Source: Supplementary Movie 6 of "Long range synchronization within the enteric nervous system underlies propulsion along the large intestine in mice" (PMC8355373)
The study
The authors film isolated whole colons from C57BL/6J mice in an organ bath of warm Krebs solution, while recording electrical activity from the smooth muscle at two sites, to infer how the gut's own nerves behave.

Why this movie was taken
It examines a colon that is not uniformly distended with fluid; it is a shorter portion of a longer recording (Movie 5). Top left: video of the colon, oral end left, anal end right. Below: traces from two extracellular suction electrodes on the outer surface, 30 mm apart: Electrode 1 (orange, proximal colon) and Electrode 2 (blue, distal colon). Slower waves are junction potentials, driven by nerve input; fast, sharp spikes are muscle action potentials. Right: spatio-temporal map of gut diameter, oral to anal across and time running vertically; by the paper's convention, paler means narrower and darker means wider. Time bars 1 s; no clock is printed. No drug is mentioned for this recording.

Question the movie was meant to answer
With the colon unevenly distended, what electrical activity occurs at each site, how do the two sites compare, and how does this relate to wall movement?

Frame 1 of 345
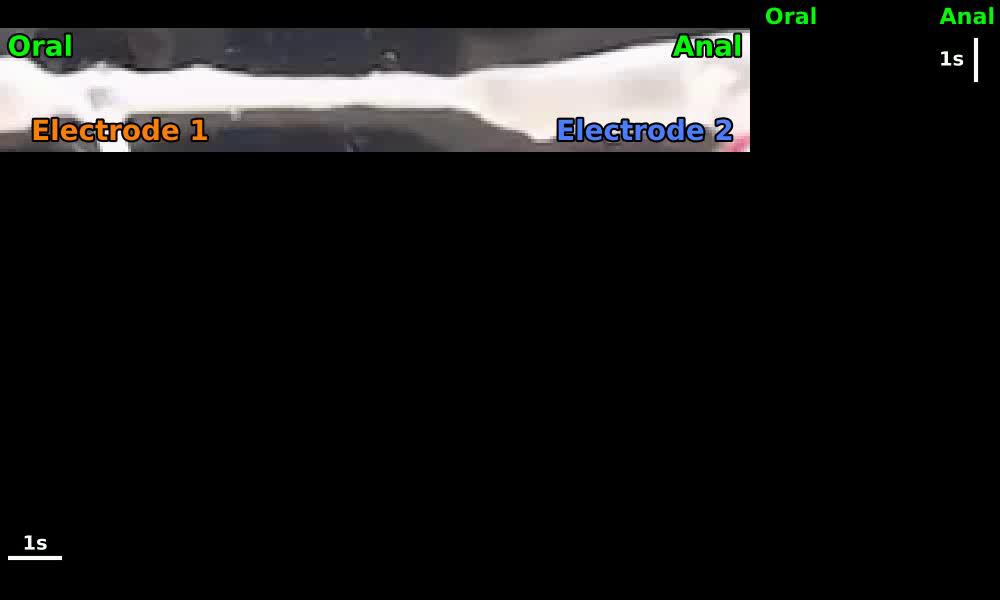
The mouse colon is a muscular tube with its own nervous system. Sensory neurons, interneurons and motor neurons in the myenteric plexus, between the circular and longitudinal muscle layers, can drive movement without the brain or spinal cord. In other work, stretch of the wall activates these circuits: excitatory motor neurons release acetylcholine and tachykinins, inhibitory ones release purines and nitric oxide, and the resulting junction potentials raise or lower the chance that the muscle fires action potentials and contracts. In isolated mouse colon, many enteric neurons can fire together during motor complexes, giving rhythmic junction potentials at about 2 Hz over long distances.

Here the load is uneven. The anal segment beneath Electrode 2 is wide and probably holds fluid, while the gut tapers sharply to a long, narrow middle segment; Electrode 1 lies near the oral end of that narrowing, with a wider piece just oral to it. The test is whether two sites 30 mm apart, under different stretch, receive coordinated nerve input, and whether each then produces muscle spikes and wall movement.

One frame cannot tell whether the narrow segment is actively contracted or simply empty and relaxed. The traces and diameter map are still blank, so no electrical state can be assigned yet.

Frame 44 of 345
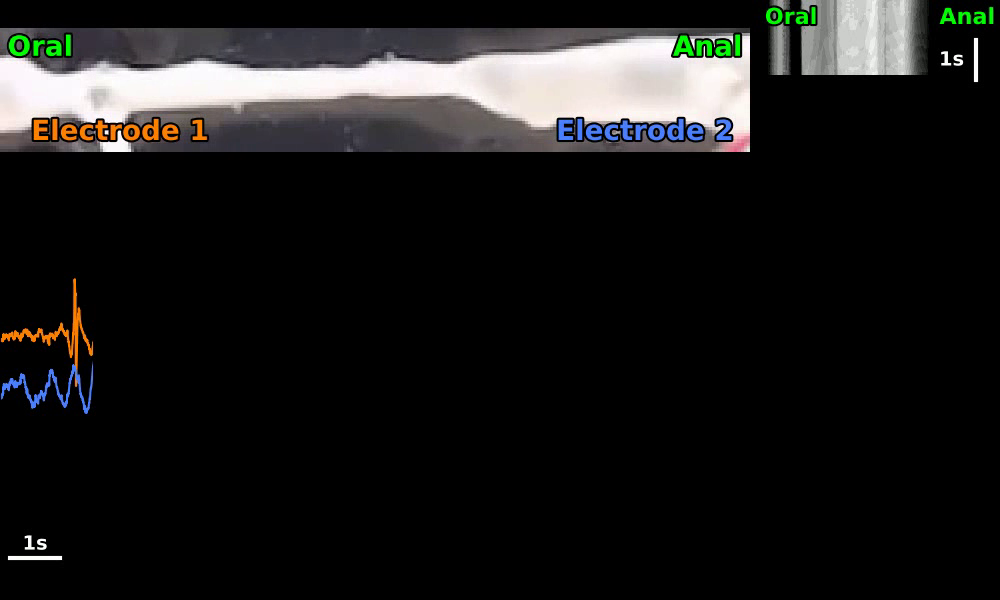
Enteric motor neurons are probably delivering rhythmic input to the distal colon, and may only now be starting to drive the proximal end. The distended distal wall under Electrode 2 shows slow oscillations that grow over about 1.7 s, with successive peaks roughly 0.4 to 0.5 s apart, matching the 2 Hz junction potentials known from mouse colonic motor complexes. No sharp spikes ride on them, so the distal muscle has probably not reached threshold, at least under the electrode.

The proximal muscle is nearly quiet until about 1.4 s, when Electrode 1 records one large, sharp action potential on the third distal peak. Both traces then dip and begin to rise again. This suggests a shared neural rhythm across 30 mm, but a single spike cannot establish it.

The diameter map shows mostly steady bands. The narrow segment and adjoining distal gut bow sideways without clear narrowing, perhaps from longitudinal muscle tension, so no circular contraction can be tied to the spike yet.

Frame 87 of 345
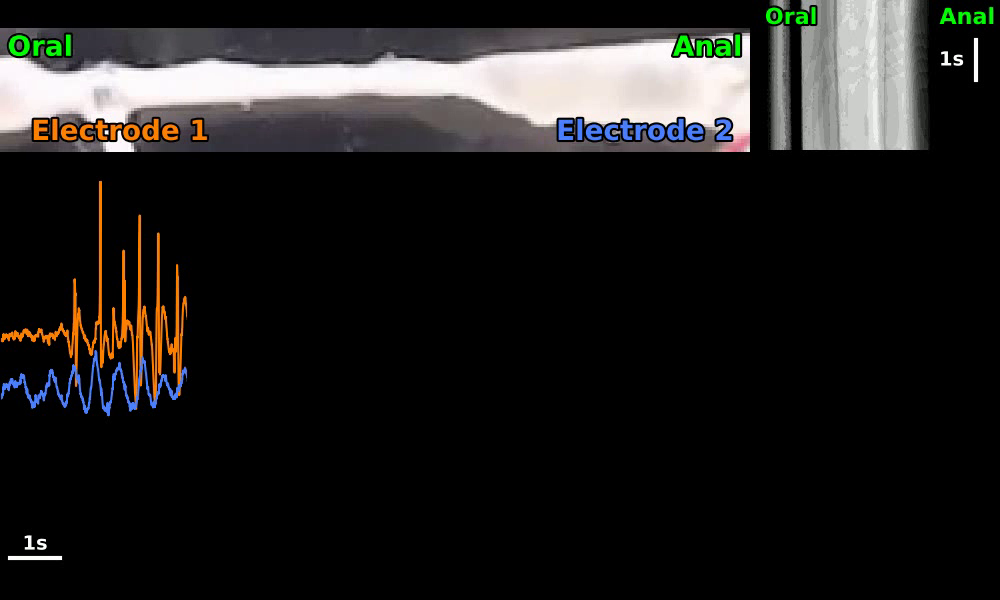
The proximal muscle has gone from a single action potential to repetitive firing, which strengthens the case for a shared neural rhythm. Electrode 1 adds five large spikes, with intervals shortening from about 0.5 s to roughly 0.3 to 0.35 s. Slower humps, probably junction potentials, now show between the spikes, and the later ones nearly coincide with Electrode 2's peaks. The spikes themselves slip from just after the distal peaks to just before them, as if the proximal muscle now reaches threshold earlier on each depolarization.

The distal muscle keeps oscillating every 0.4 s or so without sharp spikes. Its waves crest early in this interval, then shrink to about half as the cycle shortens to about 0.38 s. Faster but smaller waves may mean that motor neurons fire less synchronously, or that each junction potential is cut short by the next. Either way the distal circuits are active while the muscle stays subthreshold.

The narrow segment, still bowed sideways, slides anally by about a quarter of its own width. The neck moves about as far, while the wall at Electrode 1 moves less than half that distance. Local longitudinal muscle activity could explain this, but the narrow segment keeps its diameter and no circular constriction accompanies the spikes.

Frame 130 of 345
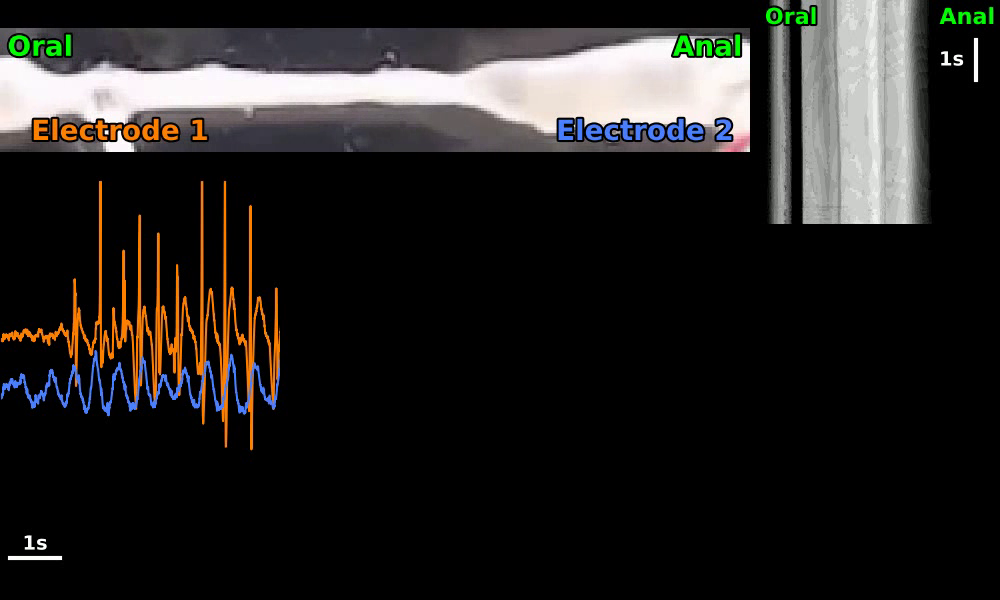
The two colonic sites now appear locked to one neural rhythm. Electrode 1 adds four action potentials about 0.45 s apart, each roughly 0.1 s before a distal peak and one per distal wave. The proximal humps between spikes have grown and peak almost together with Electrode 2's waves. Both sites also slowed together from their briefly faster cycle, which favours common drive from the enteric network over two independent oscillators, although correlation alone cannot prove it.

The outputs remain different: proximal muscle fires on each cycle, while the distal muscle still shows no sharp spikes. Shared input therefore need not produce shared muscle firing; local inhibition, stretch or excitability may set the threshold.

The narrow segment stops sliding anally and settles out of its sideways bow. The shoulder of the distended segment narrows slightly and its wall slips anally, so the junction looks more sharply necked. Contraction at the neck may be pushing content anally, but longitudinal sliding could also reshape it, and no propagating constriction is evident yet.

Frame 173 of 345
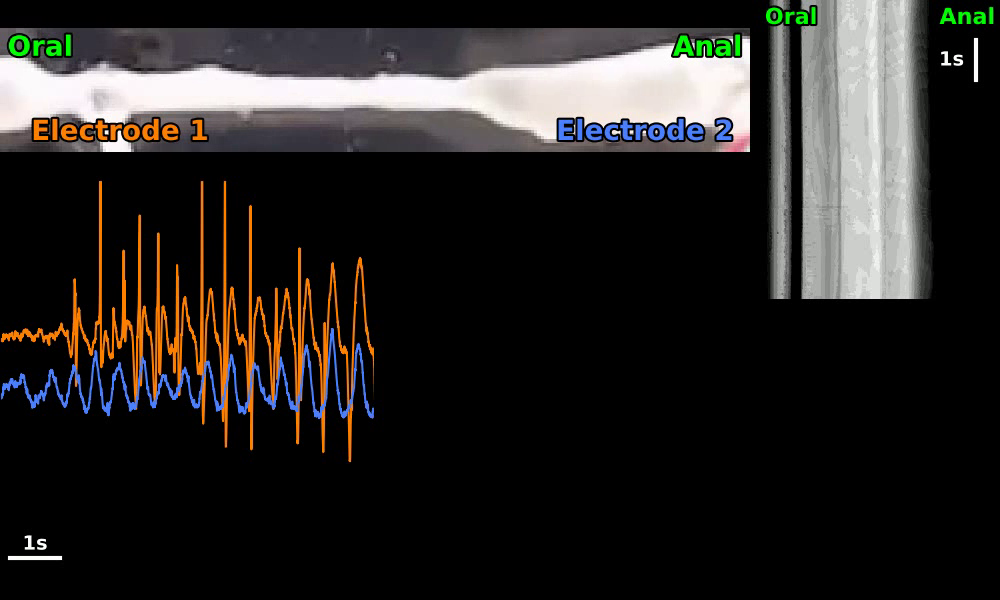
The enteric network is probably recruiting motor neurons more strongly or synchronously at both sites. The slow waves, taken as junction potentials, enlarge at each electrode over the same cycles, while their rhythm settles to about 0.47 s (2.1 Hz) and their peaks almost coincide across 30 mm. This parallel growth strengthens the case for shared neural drive, because two independent muscle oscillators would be unlikely to change together.

The proximal muscle still fires once per cycle, now about 0.13 to 0.17 s before each distal peak. Its upstroke shrinks and nearly disappears as the downward phase deepens, so firing has not stopped; the site where the spike starts, or the electrode contact, may have changed. The distal muscle remains without sharp spikes despite larger waves.

The neck and narrow segment barely change, and the diameter map shows only slight anal drift at the distal end. The reshaping noted earlier has not become a travelling constriction, so coordinated nerve activity is not yet producing clear propulsion.

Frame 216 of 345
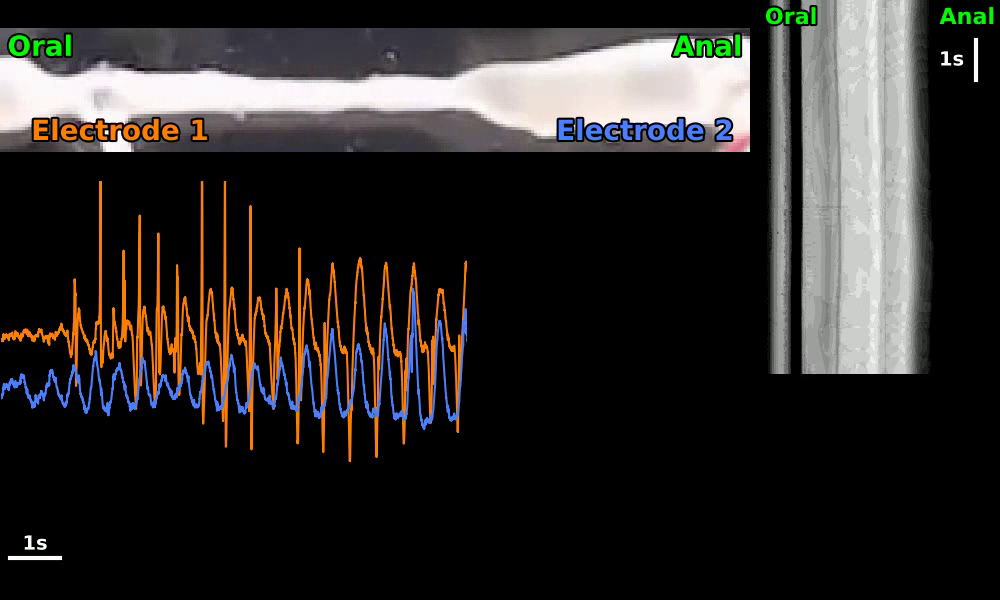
The distal muscle may now be reaching threshold. Its slow waves keep growing overall, and the largest, near 7.65 s, carries an abrupt down-and-up notch on its rise at Electrode 2, which looks like a distal action potential. The wave after it is smooth and smaller; the next has a ragged, double crest, perhaps a weaker event of the same kind. Firing there is therefore intermittent at best. This fits a shared rhythmic drive that has been building until even the distended wall approaches threshold, rather than a distal segment that cannot fire.

The proximal muscle still fires once per cycle, about 0.15 to 0.2 s before each distal peak. Its downward phase becomes shallower, while the slow waves at the two sites stay aligned at about 0.5 s intervals.

The neck and the distal shoulder move back in the oral direction, reversing their earlier anal shift, and the shoulder widens and steepens again. Longitudinal muscle shortening or a return of fluid toward the neck could explain this. The diameter map shows no travelling constriction, so vigorous synchronous activity still produces little propulsion.

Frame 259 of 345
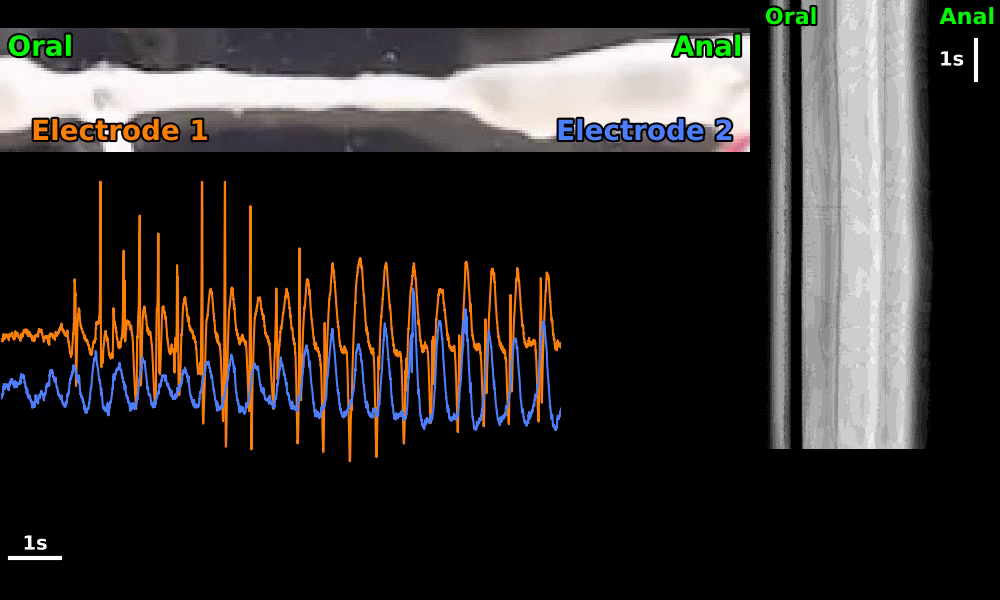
The two sites stay locked to one rhythm, but the distal muscle does not go on to fire repeatedly. Electrode 2's slow waves are now smooth and mostly smaller than the tallest of the previous cycles, without a notch or ragged crest, so any crossing of threshold there was brief. Proximal and distal junction potentials still peak almost together, at intervals of about 0.45 to 0.55 s that lengthen at both sites toward the end, further support for shared neural drive.

The proximal muscle still fires once per cycle, but its spike now leads the distal peak by only about 0.05 to 0.1 s. Its upstroke regrows over three cycles while the downward phase stays shallow, perhaps because the spike starts at a different place relative to the electrode.

The waist just oral to Electrode 1 opens noticeably, as if its circular muscle relaxed or content entered from the wider oral piece. The flared distal segment creeps orally, bringing the neck with it, and its edge in the diameter map tilts the same way; longitudinal shortening is the likeliest cause. No constriction travels anally, so sustained coordinated firing still does not propel content.

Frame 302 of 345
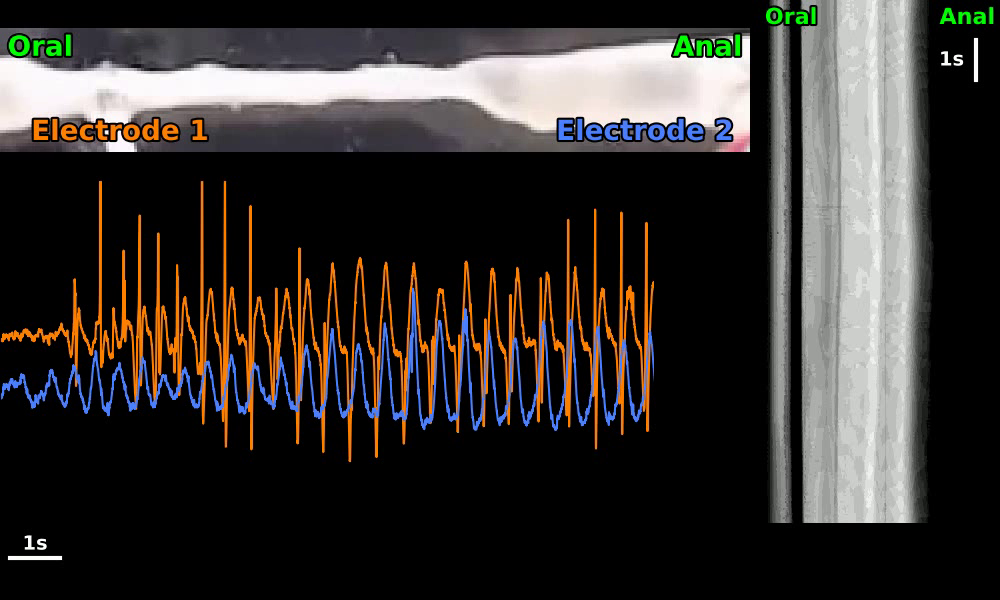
The proximal muscle regains large action potentials while the shared nerve rhythm runs on. Electrode 1 adds four tall, biphasic spikes, one per cycle at about 0.5 s, the interval shortening slightly toward 0.46 s. The downward phase has deepened again as well, so the recent shrinkage was not a steady trend; a shifting spike origin or changing electrode contact remains the likelier cause than altered drive.

The slow waves, by contrast, become slightly smaller at both sites, which may mean junction potentials are beginning to wane or are less synchronous. Taller spikes therefore need not mean stronger nerve input. Distal waves now peak about 0.05 s after each proximal spike and just before the proximal hump, still without sharp distal spikes.

The oral gut now moves most. The waist just oral to Electrode 1 shifts anally by about a third of the narrow segment's width, and the wider piece behind it broadens and follows. The wall at Electrode 1 slips a little the same way, while the wall anal to it creeps orally, so the proximal tissue between them is shortening, probably by longitudinal muscle. The neck drifts slightly anally. The narrow segment keeps its width, so this local reshaping is not yet propulsion along the colon.

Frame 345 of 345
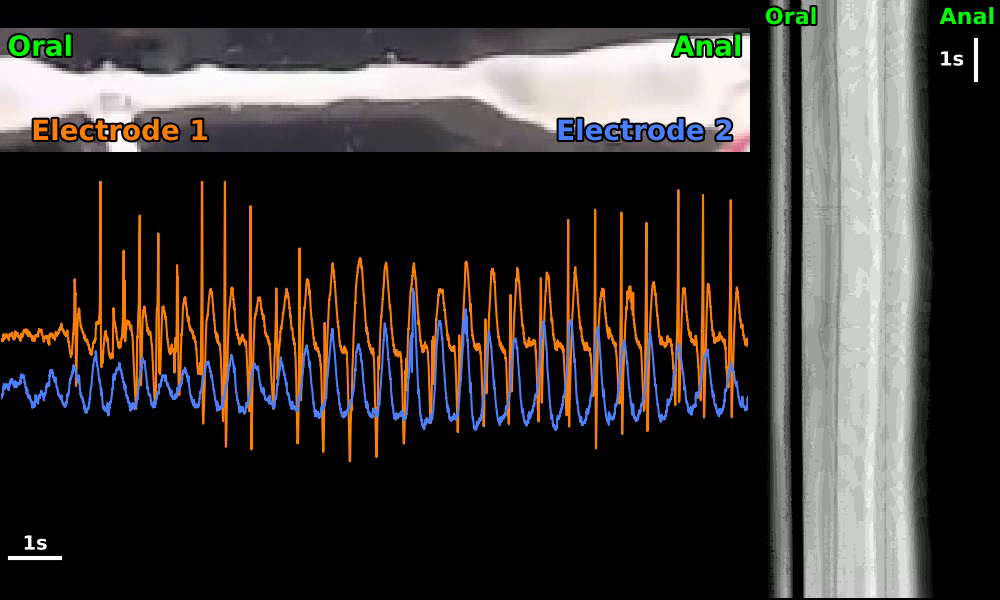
The nerve-driven rhythm now weakens mainly in the distal colon. Electrode 2's slow waves shrink over three cycles to a little over half the size of the wave just before this interval, while the proximal humps hold nearly steady, so the decline suspected at both sites is clear only distally. Fewer or less synchronous motor neurons firing there, or a change in electrode contact, could explain it.

Timing nevertheless stays shared. One proximal spike comes late, about 0.6 s after the last, whereas the distal wave lengthens only to about 0.52 s; later cycles run near 0.5 s at both sites. The proximal muscle therefore fires its tall action potential almost on the distal peak, as if it reached threshold later within a rhythm that hardly changed. The distal muscle shows no sharp spikes.

The waist just oral to Electrode 1 tightens by about a tenth, with the oral bulge close behind it, which could be a local circular contraction. The neck and distal shoulder slip anally, and the long narrow segment keeps its width. Over the whole movie, then, unevenly distended regions share rhythmic activity across 30 mm, consistent with common enteric drive, yet muscle firing differs locally and no constriction is seen to travel along the narrow segment.

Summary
The enteric nervous system can activate muscle along the isolated colon through motor neurons, whose junction potentials determine whether the muscle reaches spike threshold. Distal oscillations are already running when the clip opens. Proximal muscle fires from about 1.4 s, then roughly once per slow wave, with brief shorter intervals near 2.5–3.3 s, when distal waves halve. Both sites then share a rhythm of about 2 Hz. Slow waves enlarge at both from about 5 s. Electrode 2 shows its largest wave near 7.65 s, carrying one sharp notch, and a ragged crest near 8.6 s; these may be weak distal action potentials. Proximal upstrokes nearly vanish around 6–8 s, although downward phases continue, then return tall from about 10.5 s. Distal waves shrink after about 12 s while proximal humps persist. The narrow segment bows and slides but keeps its diameter within about 5%. From about 9 s the waist just oral to Electrode 1 opens, shifts anally, then tightens again. No constriction travels along the narrow segment. Common neural drive is the likeliest explanation for the shared rhythm.

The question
The movie answers this partly. The electrical comparison is fairly clear: the narrow proximal colon fires repeated action potentials, while the distended distal colon has mainly smooth waves, probably junction potentials, with one or two possible small spikes. Frames 87 and 173 show coordination developing; frames 259 and 345 show it sustained near 2 Hz across 30 mm. Distension therefore need not be uniform for the sites to share a rhythm. In other recordings from mouse colon, such oscillations average 1.8 Hz, occur with or without action potentials, and belong to motor complexes that nicotinic block abolishes (PMC7418536).

The link to movement is weaker. Gut width shows no clear 2 Hz pulsing with the spikes, and the diameter map stays mostly banded. Spikes could still maintain tone in the already narrow segment. The longer recording (Movie 5) shows this clip is the prelude: its overlaid line, probably marking a propagating contraction as in the related movies, leaves the oral end at about 11.4 s of this clip and reaches Electrode 1 near its close, when the oral waist tightens here. Later, proximal firing stops, large distal spikes begin about 7.5 s after this clip ends, and the distal wall narrows. Synchrony thus precedes distal contraction by many seconds. Neither movie includes nerve block, so cause is not established.

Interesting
1. The distal wall is active before the proximal wall. Movie 5 shows irregular distal oscillations, with two bouts of large spikes, for nearly 8 s before this clip while Electrode 1 is almost quiet. The stretched distal wall may have recruited the network through ascending pathways, or may simply be more active locally. Confidence in the order is fair for this one event; confidence in the cause is low. Repeated onsets recorded with several electrodes, with the fluid-filled region moved, would test it.

2. Proximal spikes lead distal peaks by about 0.15–0.2 s at 6–8 s, but nearly coincide with them after 12 s. The timing change is fairly certain; its cause is not. Proximal threshold or spike origin may shift while the neural rhythm stays shared. Intracellular recordings beside a dense electrode array could separate these from changing electrode contact.

3. Each proximal spike usually comes before the crest of its slow hump. Threshold may be reached early in a junction potential, or contraction may distort the later hump. The order is fairly certain, the mechanism uncertain. Motor complexes persist when nicardipine paralyses mouse colonic muscle (PMC7418536), so blocking muscle calcium channels should spare a neural hump but remove spike-driven movement; tetrodotoxin should remove the neural rhythm.

